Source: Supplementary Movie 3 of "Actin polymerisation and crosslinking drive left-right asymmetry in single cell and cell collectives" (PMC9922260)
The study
The authors plate single human foreskin fibroblasts (HFF) on circular fibronectin islands of 1800 µm², deplete actin-associated proteins with siRNA or add actin drugs, and measure how the actin fibres are organised. In such cells the paper distinguishes radial fibres, which originate from focal adhesions at the cell edge, and transverse fibres, which move towards the cell centre along the radial ones.

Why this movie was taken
It is the live example of one siRNA treatment. A single HFF cell treated with siRNA against profilin 1, an actin-monomer-binding protein, is confined to a circular island. Actin is labelled with LifeAct (shown in yellow); nothing else is labelled. One panel, spinning disc confocal, z-stacks shown as maximum projections. One frame every 30 min for 14 h (printed clock 0 to 840 min); cells were left at least 2 h after seeding before imaging. Scale bar 10 µm.

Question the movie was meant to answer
How are the actin fibres arranged in a cell depleted of profilin 1, and do they move over time in any consistent direction?

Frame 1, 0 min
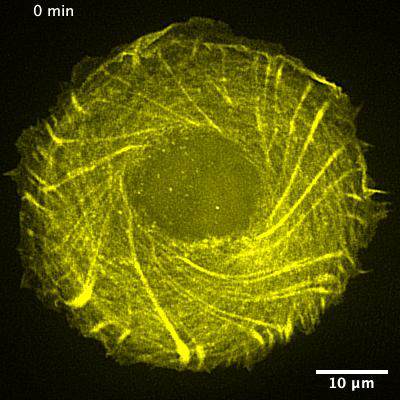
The actin cytoskeleton of a lone fibroblast is on trial here, spread over a round adhesive island so that no shape cue favours left or right. Radial fibres normally grow inward from focal adhesions, probably through formins fed by profilin-bound monomers, while myosin-rich transverse fibres travel centripetally along them. In untreated fibroblasts on such islands, earlier work describes radial fibres tilting to one side and the array swirling, usually counter-clockwise (PMC6432717). Profilin 1 depletion tests whether monomer supply helps set that organisation and its handedness.

This cell has already filled its island and still builds substantial bundles. Thick fibres run inward from bright, presumably adhesion-anchored ends, with short stubs and a few spikes at the margin and curved bundles along the edge and below a dim, actin-poor oval. That oval, about 17 µm across, is probably the nucleus and is called so here, although DNA is not labelled. The longer fibres do not point at the centre: around most of the cell, their inner ends lie clockwise of their outer ends, bending past the nucleus like a pinwheel. Radial symmetry is therefore already broken, with a tilt opposite to the one usually reported. One frame cannot show movement, nor how completely profilin was lost; if the tilt reflects ongoing flow, a clockwise drift is one possibility to test.

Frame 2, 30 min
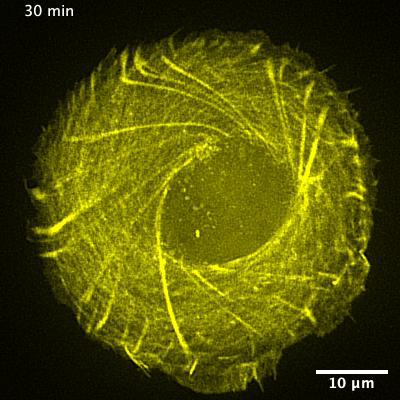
The fibroblast has wound its actin pinwheel more tightly around the nucleus, always in the clockwise sense, giving the first, still tentative, support for a clockwise drift. The long fibre rooted at the lower margin, if it is the same one, keeps its outer end nearly fixed while its inner part now follows the nuclear edge further clockwise. Fibres from the upper right converge beside the nucleus and continue as a bundle beneath it, and those from the upper left sweep past its top. Myosin-driven inward flow along tilted fibres could carry their inner ends this way, with adhesions holding the outer ends.

The nucleus has also shifted several micrometres toward the convergence, so its displacement may account for some of the wrapping there. Meanwhile, the thick lower-left anchor and the curved bundles below the nucleus have gone, and new short stubs line the upper-left edge. Assembly and turnover therefore continue under profilin 1 siRNA, but the half-hour gap makes matching individual fibres uncertain.

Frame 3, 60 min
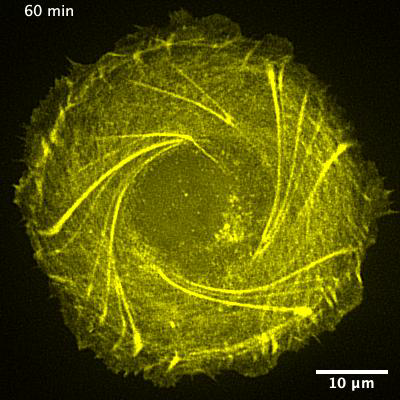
The actin array keeps winding clockwise, and this interval separates that winding from the nucleus better than the last. The nucleus has swung back several micrometres, away from the upper-right convergence, yet the pinwheel keeps its handedness. Two groups of fibres whose anchors stayed nearly in place support real movement: inner ends of the upper-right pair now reach far down past the nucleus, and the fibre from the left margin, which had faded out midway, now bends over the nucleus's top. Elongation at the anchors combined with sideways flow of the inner network would do this.

At the lower right, where there was a short stub, a thick adhesion-like end now carries a fibre about 20 µm long, so substantial bundles still form despite the siRNA; residual profilin or other monomer sources could supply them. Along the upper-left and lower edges, circumferential bundles have appeared behind a thin, ruffled rim, probably new transverse fibres. Whether the lower-margin fibre has slid clockwise or been replaced is unclear.

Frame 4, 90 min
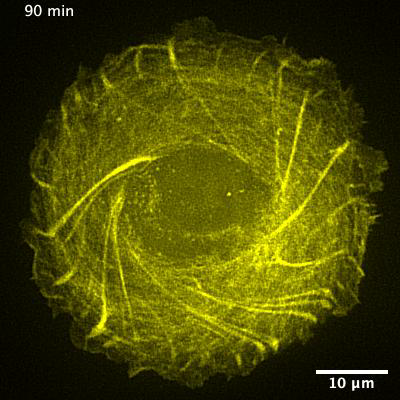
The cell now renews its clockwise pinwheel rather than simply winding it tighter. Several inner tails have withdrawn, detached or thinned: the left-hand fibre keeps its anchor, but its thick part ends short of the nucleus's top; its lower-left neighbour no longer wraps there, and the upper-right pair stops well short of its former reach. Local disassembly or contraction is plausible, although the nucleus's shift of several micrometres toward the right may also have rearranged them.

New growth retains the same bias. The right-margin fibre, anchored where it was, extends about 6 µm farther toward a dense actin convergence beside the nucleus. Where stubs lined the lower-right margin, fresh fibres now run inward and clockwise, so handedness outlasts individual fibres. The lower circumferential bundle has gone, perhaps carried inward or dismantled, while short radial stubs now stand out at the upper margin. My earlier reading of steady winding was too simple: persistent tilt is clear, sustained rotation is not.

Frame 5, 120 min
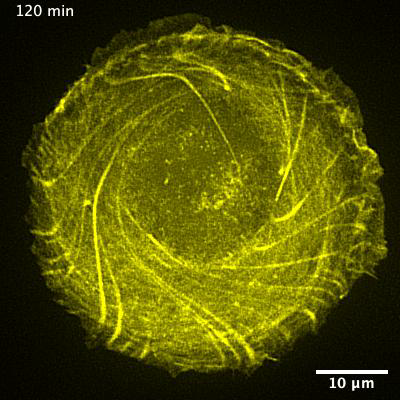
The fibroblast has swept its actin array into a fuller clockwise whorl, so the shortening at 90 min was local rather than the start of unwinding. A fibre rooted at the lower left, apparently the one that stopped beside the nucleus, now curves up the left flank and over the top, roughly 15 µm farther. Growth alone, or joining with the left-hand fibre that has lost its place at the margin, could explain this. Bottom fibres likewise now run past the lower left of the central actin-poor region, though their anchors lie about 3 µm clockwise and may be replacements.

That region has widened from about 17 to 22 µm and holds a cluster of fine LifeAct puncta, so it probably now takes in cytoplasm beside the nucleus from which the finer network has cleared. Centripetal transport also seems active: an arc joined to a radial stub near the upper margin has a likely counterpart about 4 µm inward, its tail trailing clockwise over the central region. A new circumferential bundle lies behind the ruffling upper rim. Meanwhile, the right-margin fibre has thinned outward, leaving a thick inner remnant, and its actin convergence has dispersed. Profilin 1 siRNA therefore still permits assembly and flow here, with consistently clockwise bias.

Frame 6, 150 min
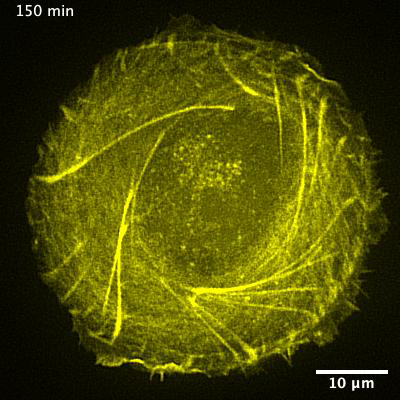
The fibroblast now gathers its fibres into fewer, thicker bundles while keeping the clockwise whorl. Lower-right fibres that had separate inner ends beside and beneath the nucleus now meet in one bright knot about 5 µm further clockwise, beside bottom fibres whose anchors have barely moved. The two lower-left fibres, still rooted separately, have zipped together and shifted about 3 µm toward the nucleus. Myosin-driven contraction and crosslinking probably produce this coalescence, as centripetal flow brings the fibres together.

Elongation continues too: where the left margin held a thick stub with a faint extension, a bundle nearly 30 µm long now arches over the nucleus's top, by growth at the adhesion or recruitment of thinner filaments. Upper-right fibres now follow the nucleus's right flank down toward its lower side.

Turnover persists, since the arc over the centre has gone and the lower-left bundle no longer reaches the top. Short radial stubs have replaced much of the upper-left circumferential bundle. Clockwise advance is again visible, but steady rotation remains unproven.

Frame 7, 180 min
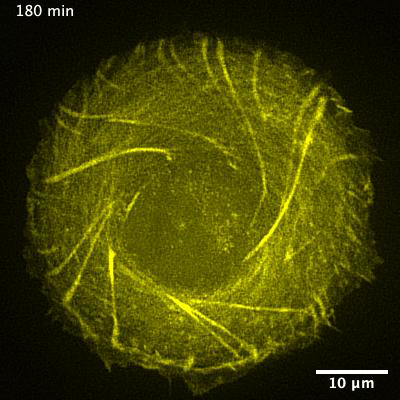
The fibroblast now breaks up several of the bundles it had just gathered and rebuilds the whorl from its edge, so the coalescence at 150 min was transient. The lower-left bundle, still anchored at the margin, ends about halfway up its former course, and a short detached piece beside the nucleus is probably its remnant. The left-hand fibre has lost about 9 µm of inner length and lies several micrometres nearer the centre with a hooked tip, as contraction or severing under inward flow might produce. The bright lower-right bundle has largely gone.

Growth compensates: two lower-left stubs have lengthened inward by roughly 7–10 µm, and long fibres now extend from the upper-left and top margins where stubs or arcs stood, all tilted clockwise. The bottom fibres, anchors nearly fixed, have swung further clockwise along the nucleus's lower-left side, the clearest direct movement here. Profilin 1 siRNA thus leaves rapid fibre renewal with its clockwise bias intact, though many replacements cannot be traced individually.

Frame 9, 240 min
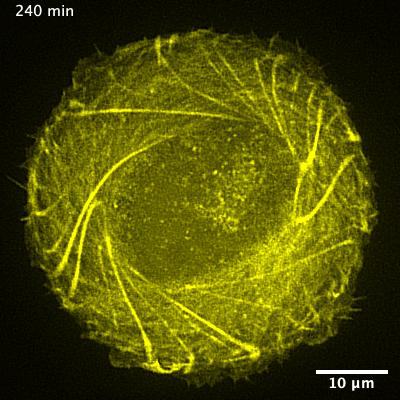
The fibroblast keeps its clockwise whorl by replacing fibres as much as by moving them. The near-vertical lower-left fibre loses its hold on the margin and shrinks to a fragment beside the actin-poor centre, while a new fibre, anchored about 5 µm along the edge, lengthens and thickens with the same tilt. The left-hand fibre disappears, but one of the lower-left pair, anchors almost fixed, roughly doubles to 26 µm and arches up the flank toward the top. Growth at the adhesion, or joining with older filaments, could achieve this.

The bottom fibres keep their anchor too. Their inner end first advances about 20° clockwise, straight across the actin-poor centre, then by 240 min lies back along its lower-left side. The clockwise advance is therefore real but not held: the fibres may have swung back, or lost and replaced their inner segment between frames. The smooth patch taken for the nucleus lies away from them midway and near them at the end, so contact with it could also bend them. In earlier work, however, enucleated fibroblasts still swirled and nuclear rotation followed the actin (PMC6432717), so the nucleus is an unlikely driver.

Upper-right fibres now kink at a bright knot and the upper-left fibre has straightened, probably under myosin-driven tension. The bias persists under profilin 1 siRNA; sustained rotation remains unproven.

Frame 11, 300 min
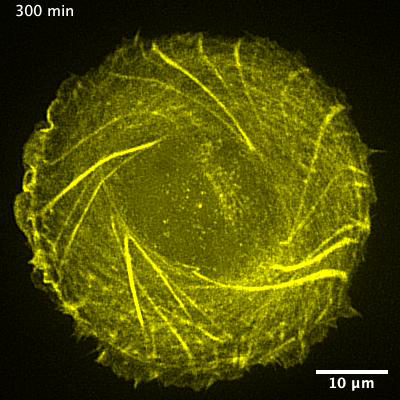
The fibroblast carries its clockwise tilt into new fibres that are already slanted while short, so the bias does not require long fibres to be wound around the nucleus. At the left margin, a stub whose anchor barely moves becomes a thick bundle nearly 20 µm long. At the lower right, a short tilted fibre appears midway and then reaches over 20 µm. Its inner end lies near where a neighbouring fibre, now cut to about 12 µm, used to end. It may therefore have captured older filaments rather than grown entirely from its adhesion.

Other fibres decline: the arching lower-left pair thins, the upper-left fibre fades, and the right-margin fibre lengthens, then thins.

The bottom fibres now converge at one point beside the central region, probably through crosslinking and contraction. Within that region, the smooth patch taken for the nucleus and the cluster of puncta beside it exchange sides from frame to frame: patch toward the upper right with puncta at the lower left midway, then the reverse. Rocking and turning by about half a turn per frame would look alike, so nuclear rotation cannot be read at this interval. Renewed tilt under profilin 1 siRNA is clear; sustained rotation is still unproven.

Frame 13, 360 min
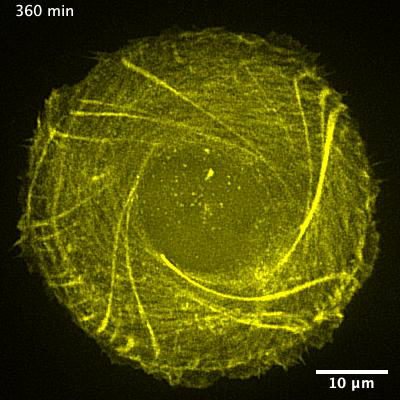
The fibroblast now wraps long clockwise-tilted fibres almost end to end around the nucleus, making this the most complete whorl so far. With its upper-right anchor fixed, one fibre thickens, then roughly doubles from 14 to 27 µm; the lower-right fibre first shortens to about 17 µm, then reaches 29 µm beneath the nucleus. Polymerisation at adhesions, joining with older filaments and sideways flow could all contribute. The neighbouring right-hand pair first detaches from the margin and then disappears, so loss of adhesion may have released it for disassembly.

The bottom fibres give the best evidence of clockwise advance so far: their shared inner end moves about 9 µm, roughly a tenth of a turn, up the left side of the actin-poor centre while their anchors stay put. The smooth patch taken for the nucleus lies on the far side at that moment, with puncta between, so it is unlikely to have dragged them. Later anchors differ, so sliding and replacement cannot be separated. Fine, nearly tangential fibres now fill the upper and lower regions, probably transverse networks. Profilin 1 siRNA leaves strong assembly and clockwise bias, but repeated rotation remains unproven.

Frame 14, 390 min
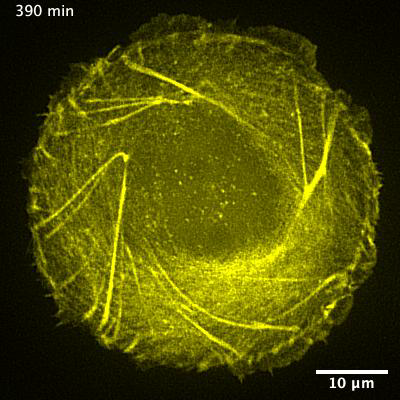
The fibroblast now breaks its near-continuous whorl into straighter, angular bundles joined at nodes, as tension and crosslinking would produce. The upper-right fibre keeps its anchor but kinks and merges with a thinner neighbour beside the nucleus, and its inner part gives way to a diffuse actin mesh. At the left, a thin marginal fibre thickens and lengthens to about 15 µm, meeting the lower-left fibre at a sharp corner. That fibre's inner end lies about 4 µm farther outward, which argues against steady clockwise advance.

The long lower-right fibre is reduced to a thin outer remnant. Its neighbour, anchor nearly fixed, extends from about 16 to 25 µm close to where the lost inner end lay, so it may have captured those filaments. A new clockwise-tilted bottom fibre also appears.

The nucleus shifts several micrometres upward, where upper-left fibres now converge, and broad thin protrusions spread beyond a circumferential bundle. Under profilin 1 siRNA, the bias persists through remodelling without sustained rotation.

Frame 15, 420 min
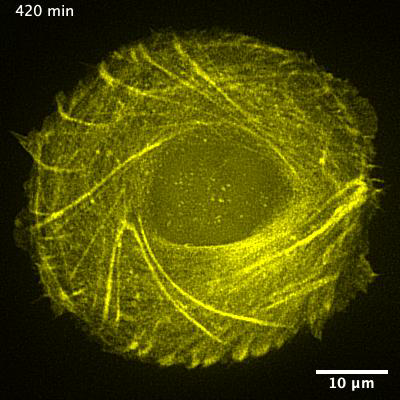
The fibroblast releases one tension node and forms another, so its joined fibres exchange partners while the clockwise tilt persists. The left-hand fibre keeps its anchor but frees itself from the corner with its lower-left neighbour. Its thick part lengthens from about 16 to 21 µm and continues as a thin strand over the nucleus. The lower-left fibre, cut from about 24 to 13 µm, now joins a bottom fibre at a new corner. The longer bottom fibre extends several micrometres clockwise with its outer end almost fixed; its neighbour also reaches farther inward, though its outer end has drawn in about 3 µm. Severing, contraction and capture of existing filaments could explain this better than polymerisation alone.

The kinked upper-right bundle disappears, and a thick bundle about 25 µm long runs from an anchor more than 10 µm clockwise, bordering the former mesh. That mesh may have condensed onto it, but replacement and sliding cannot be separated. The nucleus appears more elongated, perhaps squeezed by flanking bundles. The broad upper protrusions have withdrawn.

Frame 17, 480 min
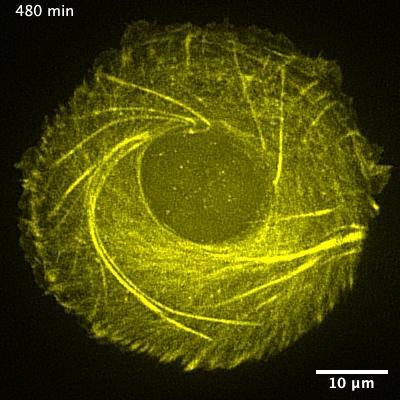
The fibroblast now shows its clearest clockwise advance, carried by the two bottom fibres. Their inner ends travel from the nucleus's lower-left flank to its upper left in two successive steps, nearly a fifth of a turn, and the longer fibre extends from about 28 to 46 µm. Its outer end slides only about 3 µm clockwise. Nuclear drag explains little here: the nucleus shifts only 2–3 µm and rounds up, while the fibres bow several micrometres away from it. Growth plus sideways flow is likely, though joining with the left-hand fibre could add length. Release from the lower-left corner probably freed the pair to move.

The thick right-hand bundle first swings over the nucleus's lower edge with its anchor fixed; it then lies beneath, anchored about 7 µm clockwise, by sliding or replacement. A new upper-right fibre keeps its outer end but loses its thin inner tail. Profilin 1 siRNA thus permits directed clockwise movement. Inner parts sweep round while outer ends stay nearly rooted, as in the counter-clockwise swirl of a control cell in the same study, so swirling need not mean that the whole array turns.

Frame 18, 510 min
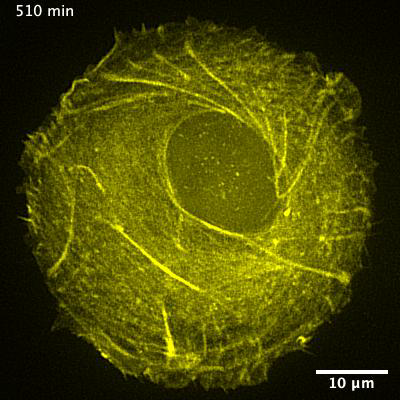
The fibroblast loses its most advanced clockwise bundle yet rebuilds the whorl elsewhere. The long bottom pair is gone, leaving what is probably one remnant: a straight, unanchored fibre about 15 µm long, several micrometres nearer the centre. Severing or loss of adhesion, then contraction and inward flow, would explain this. The advance at 480 min was therefore real but did not persist in those fibres.

With its anchor fixed, the upper-left fibre now follows the nucleus over its top and down the right flank. Near the top, a stub of about 4 µm gives way to a long clockwise-tilted fibre; both run toward a node with upper-right fibres. The right-hand bundle, if the same one, is thinner and anchored about 6–7 µm further clockwise, its inner part wrapping the nucleus, which has shifted about 3 µm up and right.

Along the lower margin, circumferential bundles replace most radial stubs, though one thick, nearly radial fibre appears. Profilin 1 siRNA thus leaves clockwise bias outlasting individual fibres.

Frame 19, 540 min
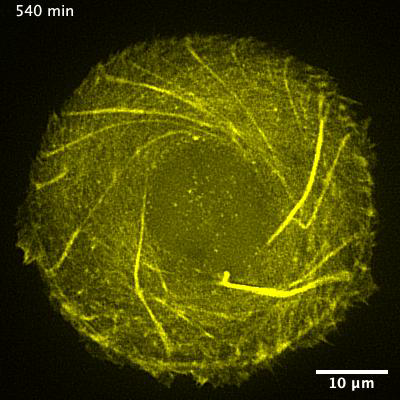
The fibroblast quickly rebuilds a nearly complete clockwise whorl, mostly by extending fibres from anchors that barely move. The nearly radial bottom fibre grows from about 7 to 25 µm and kinks up the nucleus's left flank. The unanchored remnant beside it has gone, and the new segment beyond the kink has a similar length, so capture is plausible. The lower-left fibre extends over the nucleus's top, and a left-hand stub of about 6 µm reaches over 20 µm. Such synchronous gains suggest growth at adhesions plus sideways or inward flow recruiting existing filaments.

The lower-right bundle also keeps its anchor but shortens, thickens and ends in a sharp hook, as severing and myosin contraction would produce. The nucleus has moved about 4 µm downward and may have pushed its middle outward. The upper-right node has dissolved, while a fibre there thickens and lengthens to about 22 µm. Under profilin 1 siRNA, clockwise advance is renewed fibre by fibre, not shown as whole-array rotation.

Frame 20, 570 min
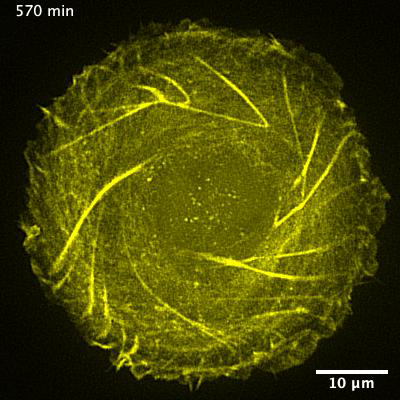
The fibroblast keeps its clockwise tilt, but its linked bundles now exchange segments and contract toward nodes. At the lower right, two fibres already joined at 540 min now merge about 8 µm further inward and clockwise, and their hooked end has straightened; zippering under myosin-driven inward flow would do this. On the right, the upper fibre shortens from about 22 to 10 µm while its hooked neighbour, anchor nearly fixed, gains an inner segment close to the lost part, probably captured through their earlier link.

Above the nucleus, smooth arcs become straight fibres meeting at sharp corners, some detached from the margin, as tension and release from adhesions would produce.

The lower-left fibre thickens from the same anchor. The kinked bottom fibre has gone; shorter ones lie roughly 10 µm clockwise, too far to call sliding, while a nearby fragment lengthens from about 9 to 22 µm. Thin ruffles spread at much of the edge. Profilin 1 siRNA thus still permits local clockwise transport, without coherent rotation of the whole array.

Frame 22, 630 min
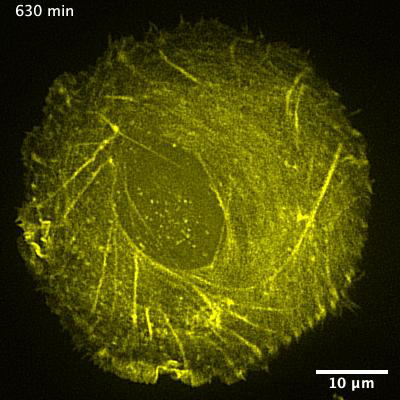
The fibroblast first smooths its angular bundles into a nearly continuous clockwise whorl, then breaks much of it down again. Linked fibres lengthen into thinner arcs wrapping a round nuclear region about 15 µm wide, as node release and growth would produce. The two arcs over the nucleus then disappear, except perhaps for a strand on its right flank, and a fine, diffuse mesh occupies the upper right. Disassembly and dispersal into that network is plausible.

The outer right-hand arc keeps its anchor and reaches slightly farther clockwise beneath the nucleus, but its middle bows outward as the nucleus shifts about 3 µm left. Its inner neighbour is lost, with only short pieces left near the upper-right edge.

The nuclear region stretches to about 24 µm and becomes angular where fibres border it, suggesting uneven actin tension. Below it, converging fibres now pass through a dense clump, possibly contracted remnants, while short radial stubs line the lower-right rim. Clockwise tilt again outlasts the long bundles under profilin 1 siRNA; coherent rotation remains unproven.

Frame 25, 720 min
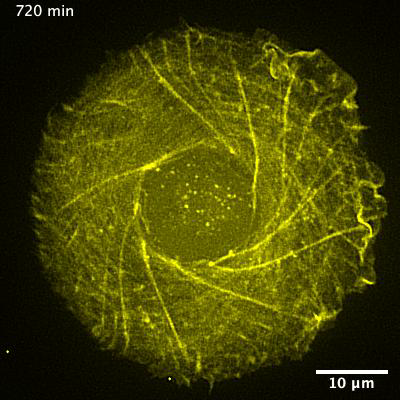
The fibroblast rebuilds its clockwise whorl across the region that had dispersed into mesh, but only after several bundles shorten. The right-hand arc first thickens, its inner end reaching below the nucleus. It then keeps its outer end almost fixed while its roughly 23 µm span collapses to about 12 µm with a coiled, buckled tip, as a tensed bundle severed or released at its inner end would; the release itself falls between frames. Two right-hand fibres of about 22 µm then meet at a node near the lost end; fast regrowth or capture of older filaments could explain them.

Top fibres likewise extend over the nucleus, shorten around a knot and re-form. The left-hand fibre thickens at about 15 µm, then extends to about 22 µm. The lower-right fibre's inner end advances several micrometres clockwise, although shifts of the nucleus and cell contribute.

The nuclear region rounds to about 16 µm, suggesting more even tension, and ruffling moves to the right margin. Clockwise bias survives renewal under profilin 1 siRNA; coherent rotation is still not shown.

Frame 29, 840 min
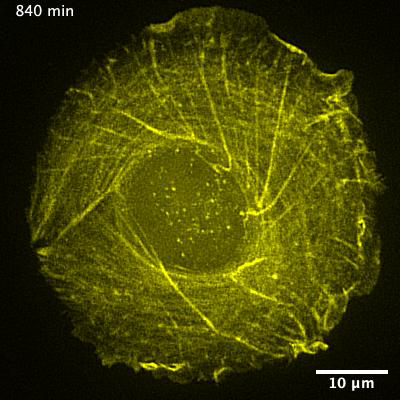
The fibroblast ends the 14 h still in a clockwise whorl, but a looser one, after another cycle of contraction, loss and renewal. On the right, the two fibres meeting beneath the nucleus first join in a hairpin, which condenses into a dense clump about 5 µm counter-clockwise along the nucleus's lower side. The clump then breaks up, leaving short hooked pieces, as myosin contraction followed by release would produce. A second hairpin forms on the nucleus's right flank and tightens into a node of several fibres that also drifts slightly counter-clockwise. Fibres reaching it from the upper margin run nearly radially: the median tilt of the stronger fibres falls from nearly 40° to about 27°.

The long bottom and lower-right fibres largely vanish into mesh, then clockwise-tilted bundles reappear, one spanning roughly 30 µm from the bottom margin to the nucleus's left flank. The left-hand fibre gives way to a fan anchored several micrometres counter-clockwise, so its renewal is not whole-array rotation.

Over 14 h, profilin 1 siRNA leaves assembly active, with persistent clockwise tilt that relaxes late and intermittent clockwise movement. A control cell in the same study tilts and turns counter-clockwise, so the sense is reversed here, but one cell of each kind cannot by itself attribute that to profilin loss.

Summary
The fibroblast builds radial fibres at peripheral anchors, presumably focal adhesions, while a contractile network probably draws actin inward. Its fibres already tilt clockwise at 0 min, by a median of about 40°, their inner ends lying clockwise of their outer ends. Fibres lengthened and wrapped the centre by 120 min, gathered into thick bundles at 150 min and partly came apart by 180 min; meanwhile the actin-poor centre widened from about 17 to over 20 µm. This cycle recurred: a nearly complete whorl at 360 min became angular, linked bundles at 390–420 min. The clearest advance came at 420–480 min, when two bottom fibres swept nearly a fifth of a turn clockwise, but they were lost by 510 min. The whorl was rebuilt at 540 min, partly dispersed by 630 min and rebuilt again by 720 min, between collapses. From 720 to 840 min fibres knotted, some nodes retreated counter-clockwise and tilt relaxed to about 27°. Polymerisation, capture of older filaments, contraction and severing probably maintain the pattern together, so handedness outlasts individual fibres.

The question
Arrangement is clear: long fibres form a clockwise pinwheel (tilt mostly 44–54° from 60 to 600 min), with circumferential bundles and finer mesh. Movement is partly answered. Inner ends advance clockwise while anchors stay nearly fixed, best at 180–210, 300–330 and 420–480 min, but they also retreat, collapse and are replaced. Whole-array rotation is not shown, yet its absence is not shown either: the pattern changes so much in 30 min that successive frames give no measurable overall turn, and the unlabelled nucleus cannot be followed. A control cell in the same study tilts the other way, by about 16–25°, and its labelled nucleus makes about 1.3 counter-clockwise turns in 14 h, matching earlier work (PMC6432717). The sense here is therefore reversed, although one cell, without a knockdown measurement, cannot show that profilin 1 loss caused it.

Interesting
Linked fibres exchange partners, form hairpins and collapse (390–420, 540–570, 630–840 min). Inner-end tension and severing may reset the whorl, limiting sustained rotation. Moderately confident; test with faster imaging of myosin and α-actinin, laser cutting and graded myosin inhibition.

New fibres are often tilted while still short (240–300 min), so bias may arise near adhesions, through formin-driven growth or local flow, rather than by winding around the nucleus. Earlier work found swirling in enucleated fibroblasts (PMC6432717). Moderate to low confidence, because a short visible segment may be part of a longer, dim fibre. Image actin with paxillin every few seconds, photobleach fibre bases and enucleate profilin-depleted cells.

LifeAct puncta lie over the central region throughout. From 60 to 330 min many form a cluster that repeatedly changes sides, apparently opposite the nucleus; later they are scattered, and brighter after 600 min. The cluster may mark a juxtanuclear organelle that rocks or turns quickly, or separate clusters that come and go. Similar puncta occur in an enucleated, latrunculin-treated cell of the same study, so a nucleus is not needed. Their identity and any link to profilin remain unknown; a DNA dye, Golgi and endosome markers, phalloidin and imaging every 2 min would distinguish these.

